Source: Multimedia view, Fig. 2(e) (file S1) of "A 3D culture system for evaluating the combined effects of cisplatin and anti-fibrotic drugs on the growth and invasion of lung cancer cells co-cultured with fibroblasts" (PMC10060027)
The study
The authors embed spheroids of A549 human lung adenocarcinoma cells (about 1000 cells seeded for each) together with MRC-5 human lung fibroblasts in a fibrin/Matrigel hydrogel, and use this 3D culture to test cisplatin with or without anti-fibrotic drugs.

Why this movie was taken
It is part of the basic description of the co-culture; no drug treatment is mentioned for it. It is a single-panel confocal time-lapse of one spheroid and the gel around it. Cancer cells are red (CellTracker Red CMTPX is the dye given for cancer cells; the spheroid can look orange) and fibroblasts are yellow (their label is not named). The printed clock runs from 00:00 to 14:00, read as hours:minutes, over 15 frames, so about 1 h apart; the figure caption mentions 12 h of observation. Scale bar 200 µm.

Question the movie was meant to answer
How do cancer cells and fibroblasts at and around the rim of the spheroid behave over time, and how are their positions and movements related, if at all?

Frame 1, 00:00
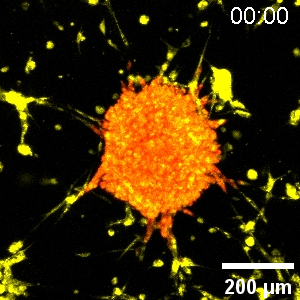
A tumour spheroid of A549 lung adenocarcinoma cells, held together by cell-cell adhesion, sits in a fibrin/Matrigel gel shared with MRC-5 lung fibroblasts. Cancer cells at its rim can leave by gripping the matrix and squeezing through or degrading it. In other co-cultures, fibroblasts help by opening matrix tracks that cancer cells follow (PMC4782997), by pulling and aligning fibres, by secreting growth factors, or by towing cancer cells through direct adhesion (reviewed in PMC8375131). The movie asks whether cancer cells advance where fibroblasts lie, and which cell type leads.

Invasion has already begun at clock 00:00, so the clock does not start at embedding. The spheroid is a compact mass roughly 350 µm across, but CMTPX-labelled cancer cells project from its rim in short spikes and a few thicker, probably multicellular strands. One small cancer cell above the tumour already looks separate, 30–40 µm outside the rim and in line with the inner end of a long fibroblast process. Several strands also line up with fibroblasts: one tapering strand ends at a fibroblast whose thin processes continue outward, another points into a fibroblast cluster, and on the left flank long fibroblast processes reach the rim beside a small cancer-cell protrusion. Other spikes have no obvious partner. Many fibroblasts are spread or clustered, consistent with gripping the gel, while others remain round. The pairing suggests guidance, but a single time point cannot show who arrived first, and overlap does not prove contact. The mixed signal inside the spheroid also prevents identifying fibroblasts there.

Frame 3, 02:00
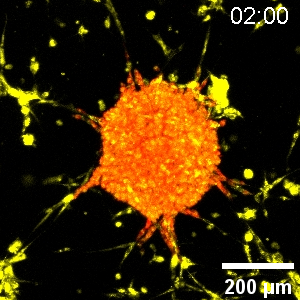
Cancer cells are now advancing along paths that fibroblasts already occupied, so at several sites the order is fibroblast first, cancer cell second. On the left flank, two CMTPX-labelled tips move out roughly 50 µm in 2 h beside fibroblast processes present from the start. Above the tumour, the separate cancer cell stretches outward, its leading end gaining about 50 µm and meeting the inner end of the long fibroblast process ahead of it. The thick lower strand likewise extends along a fibroblast process to the cluster beyond it. At the lower left, cancer cells close in on a fibroblast body that barely moves, which fits following a track better than being towed.

Fibroblasts also approach the tumour: the large cluster shifts against the upper-right rim, and a thin process now lines up with a small lower spike. Underneath, the fibroblasts have probably aligned or opened the matrix, though both cell types could be following the same pre-existing fibres. The spheroid body hardly enlarges, so this is local migration rather than bulk growth. One right-hand spike shortens slightly, so not every protrusion advances.

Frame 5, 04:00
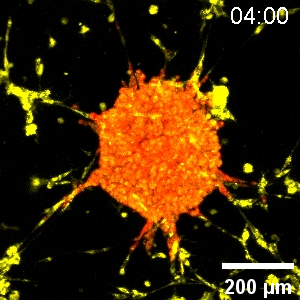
Cancer cells and fibroblasts are now moving relative to each other in several ways, so no single leader explains invasion. Above the tumour, the separate cancer cell migrates another 60–70 µm outward along the fibroblast process in 2 h, and a second cancer-cell strand leaves the rim on the same line behind it, as if both use one track. At the lower left, the fibroblast body begins to shift outward, by about 15 µm, while the foremost CMTPX signal spreads past it along its process by roughly 90 µm; co-migration or towing is possible there. In the thick lower strand, a fibroblast body appears to move back toward the tumour while cancer cells extend past it, which argues against towing at that site.

On the right, one spike advances about 30 µm toward a fibroblast. A neighbouring cancer cell reaches the fibroblast's far side and now looks separate from the spheroid, though a link could lie out of plane. Just below, the fibroblast elongates toward a cancer-cell spike that hardly advances, closing the gap itself. Shared, fibroblast-remodelled matrix tracks could carry traffic both ways. The left-flank tips have largely stalled, so lying beside a fibroblast does not guarantee continued advance.

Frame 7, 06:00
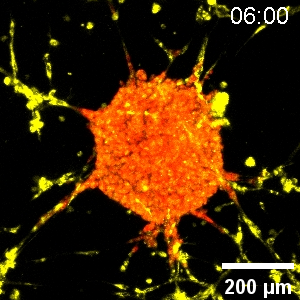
Cancer cells are extending fastest along fibroblast tracks already in place, and at the clearest sites they travel independently of or against the fibroblast. Above the tumour, the lone CMTPX-labelled cell moves nearly 60 µm farther in 2 h and overtakes a fibroblast body that hardly moves, while the second strand lengthens along the same line behind it. At the lower right, a strand lengthens by roughly 70 µm along a pre-existing fibroblast process, while that fibroblast's body shifts slightly toward the tumour. Both favour contact guidance or a prepared matrix path over towing. Cancer-cell signal also climbs a fibroblast at the upper right.

On the left flank, the separate tips give way to one broad wedge, probably several cells following a shared path, as the fibroblast process withdraws from the rim. The fibroblast cluster moves about 17 µm toward the tumour, and a nearby round cell and even a small speck move 5–10 µm the same way, which suggests that contractile cells are pulling the gel inward, though local drift is possible.

Advance is not uniform: a right-hand spike thins and retracts, and a lower strand breaks, leaving a cancer cell beside a fibroblast, apparently detached in this view.

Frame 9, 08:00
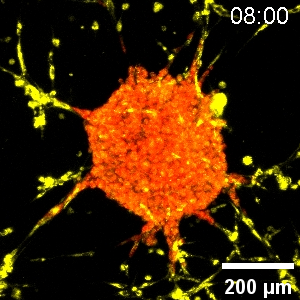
Another cancer cell now leaves the rim along a fibroblast-associated path, again against the fibroblasts' own movement. Above the spheroid, a CMTPX-labelled strand still attached at 07:00 breaks from the rim by 08:00 and shifts outward roughly 40 µm, while the fibroblast on the same line moves inward. It follows the line taken by the earlier lone cell, which has meanwhile turned onto another fibroblast process and is leaving view. Nearby, a separate cancer cell spreads outward along a fibroblast branch, and cancer-cell signal climbs farther up the upper-right fibroblast. At the lower right, the strand tip advances as the fibroblast body ahead approaches. Pulling by these fibroblast bodies is therefore unlikely to drive the advance, though their processes could still guide it.

Fibroblasts on the left and right keep drifting inward, and the spheroid widens by about 20 µm, probably through rim spreading, possibly growth. This shortens exposed spikes without true retraction. The neighbouring lower-right strand does recede, however. At the lower left the cancer front stalls, although a fibroblast body behind it still edges outward. The cancer cell I called apparently detached below now looks connected again, so that break was temporary or out of plane.

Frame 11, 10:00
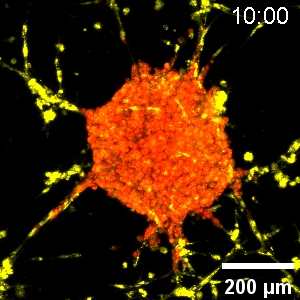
Invasion is becoming more fragmented: several strands split into separate cancer cells as fibroblasts draw inward. Below the spheroid, two CMTPX-labelled spikes lose their visible link to the rim; one leaves a small cell farther out, the other a rounded cell beside a fibroblast process. Above, another set of separated cancer cells rounds up. Weakened cell-cell adhesion or strand tension could cause this, though rounding may also mean lost grip or dying cells, and links may lie out of plane.

On the left flank, the fibroblast cluster moves 20–25 µm inward while the cancer wedge shortens by a similar amount. The whole field, spheroid included, drifts about 8 µm the same way, so only the remainder is approach; relative to the spheroid, separate fibroblasts on both flanks still close in slightly, consistent with gel contraction. The cancer cell that detached above now overlaps its inward-moving fibroblast, and a thin process spans back toward the rim.

Advance continues elsewhere: the previously receding lower-right strand extends about 20 µm toward a nearly stationary fibroblast. At the lower left, the cancer front gains about 25 µm as the fibroblast body on that track moves outward too, so co-migration is possible there. The thick lower strand stalls.

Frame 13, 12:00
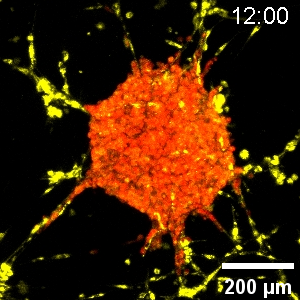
A lone cancer cell is now migrating below the tumour. The small CMTPX-labelled cell that had lost its link to the rim travels another 50–60 µm outward in 2 h, along a line leading to a thin fibroblast. This movement opposes the inward drift elsewhere, so active crawling is likelier than passive transport, and its pace resembles that of the lone cell that left the upper rim earlier. A faint spike behind it points the same way, perhaps using the same matrix track.

Its rounded neighbour instead draws inward and looks rejoined to a strand, so that separation was temporary or its link lay out of plane.

Along the lower-left track, one fibroblast body moves about 20 µm outward with cancer cells close behind it, so towing or shared guidance remains possible there; a second fibroblast body farther out steps back toward the tumour. The lower-right and upper-right spikes advance only about 10–15 µm. Left and right fibroblasts, and even a speck, continue inward by roughly 10–20 µm, consistent with gel contraction. The spheroid barely enlarges. A cancer cell also re-enters beside the upper fibroblast, about where the earlier lone cell left view; it may be that cell turning back, though a different cell is possible.

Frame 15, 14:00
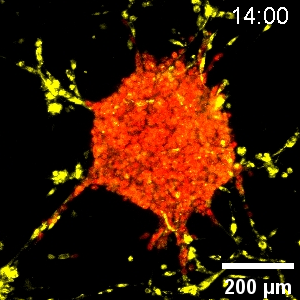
Cancer cells and fibroblasts now use the same routes in both directions, and some strands are giving way to single cells. The lone CMTPX-labelled cell below the tumour crawls another 50–60 µm outward and meets the thin fibroblast, whose far end draws toward it. Above, the cancer cell that came back into view moves about 60 µm toward the spheroid, further than its neighbouring fibroblast, so it is probably crawling rather than only being carried inward with the gel. If it is the earlier lone cell, it has reversed along the line it left by.

An upper-right cancer cell shifts outward and appears to leave the rim. Along the lower-left track, the cancer front gains about 20 µm while the strand behind thins, and the nearer fibroblast body continues outward in step with it. The lower-right spike instead retracts roughly 20–25 µm, although a fibroblast process still marks its path.

Flanking fibroblasts keep moving inward, fitting continued gel contraction, and the rim cluster increasingly overlaps the spheroid. Fibroblasts therefore seem to mark permissive paths, probably through contact or remodelled matrix, without consistently leading or guaranteeing advance.

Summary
An A549 spheroid and MRC-5 fibroblasts remodel their shared gel together: the fibroblasts probably pull and align it, while cancer cells leave along the resulting paths. Invasion had already begun at 00:00, with cancer-cell strands aimed at fibroblasts and one cancer cell already apart from the rim. That cell migrated about 170 µm along a fibroblast process by 06:00, overtaking a fibroblast body; a second strand followed its line and broke free by 08:00. On the longest-lasting fibroblast track, at the lower left, the CMTPX-labelled front ended about 160 µm farther out at 14:00. Advance was intermittent: some strands stalled, retracted, broke or rejoined.

From 08:00 onward more cancer cells appeared separate from the tumour. One below it, detached in view at 10:00, travelled about 105 µm to reach a thin fibroblast by 14:00, at much the same pace as the first (25–30 µm per hour). Meanwhile most flanking fibroblasts moved inward, one cluster by about 100 µm, consistent with gel contraction plus crawling and a little field drift. The spheroid widened from roughly 320 to 400 µm, through rim spreading, proliferation or both; the movie cannot separate these.

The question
The movie answers partly. Cancer cells and fibroblasts are related in position: the longest, most persistent strands follow fibroblast lines (00:00, 04:00, 10:00, 14:00). At several sites the fibroblast was there first, and cancer cells advanced past stationary fibroblast bodies or as those bodies moved inward (04:00–08:00), which favours guidance along processes or remodelled matrix over towing. The lower-left track differs: from about 03:00 to 14:00 a fibroblast body moved roughly 100 µm outward with cancer cells close behind it, so towing or joint migration remains possible there. Both patterns have precedent: in a salivary carcinoma co-culture, cancer cells followed tracks behind tumour-derived fibroblasts, but some led when the fibroblasts were normal (PMC4782997).

The coupling is loose. Some spikes lack a visible partner, some accompanied strands stall or retract, and traffic runs both ways. One spheroid, without a fibroblast-free control or visible fibres, cannot show that fibroblasts cause invasion, and overlap does not prove contact.

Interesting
1. The lower lone cancer cell follows a line whose fibroblast had already withdrawn outward (04:00–14:00), with a gap of roughly 80 µm at 10:00. Above the tumour, successive cancer cells use one line, and one returns near the point where the first left view. A persistent matrix track could guide them without contact to a cell body, though a chemical cue or a dim process is possible. Confidence: moderate. Test: image fibrin by reflection and inhibit proteases or contractility.

2. The fibroblast cluster at the rim loses more than 70% of its bright area by 12:00 while overlapping the tumour, and thin fibroblast-like lines appear across the spheroid (04:00–14:00). Fibroblasts may be entering or coating it, though overlying cells could look the same, and general dimming of the fibroblast signal (about a quarter by 12:00) explains part of the loss. Confidence: low to moderate. Test: z-stacks with nuclear-labelled fibroblasts.

3. Many fibroblast processes look beaded or fragmented by 10:00–14:00, and some cancer strands break into rounded bodies. This could reflect lost tension, stress, light damage or dye packaged in vesicles; a drop in fibroblast signal in the last frame exaggerates it at 14:00. Confidence: high for the appearance before then, low for the cause. Test: viability dyes, unilluminated controls and a membrane reporter.

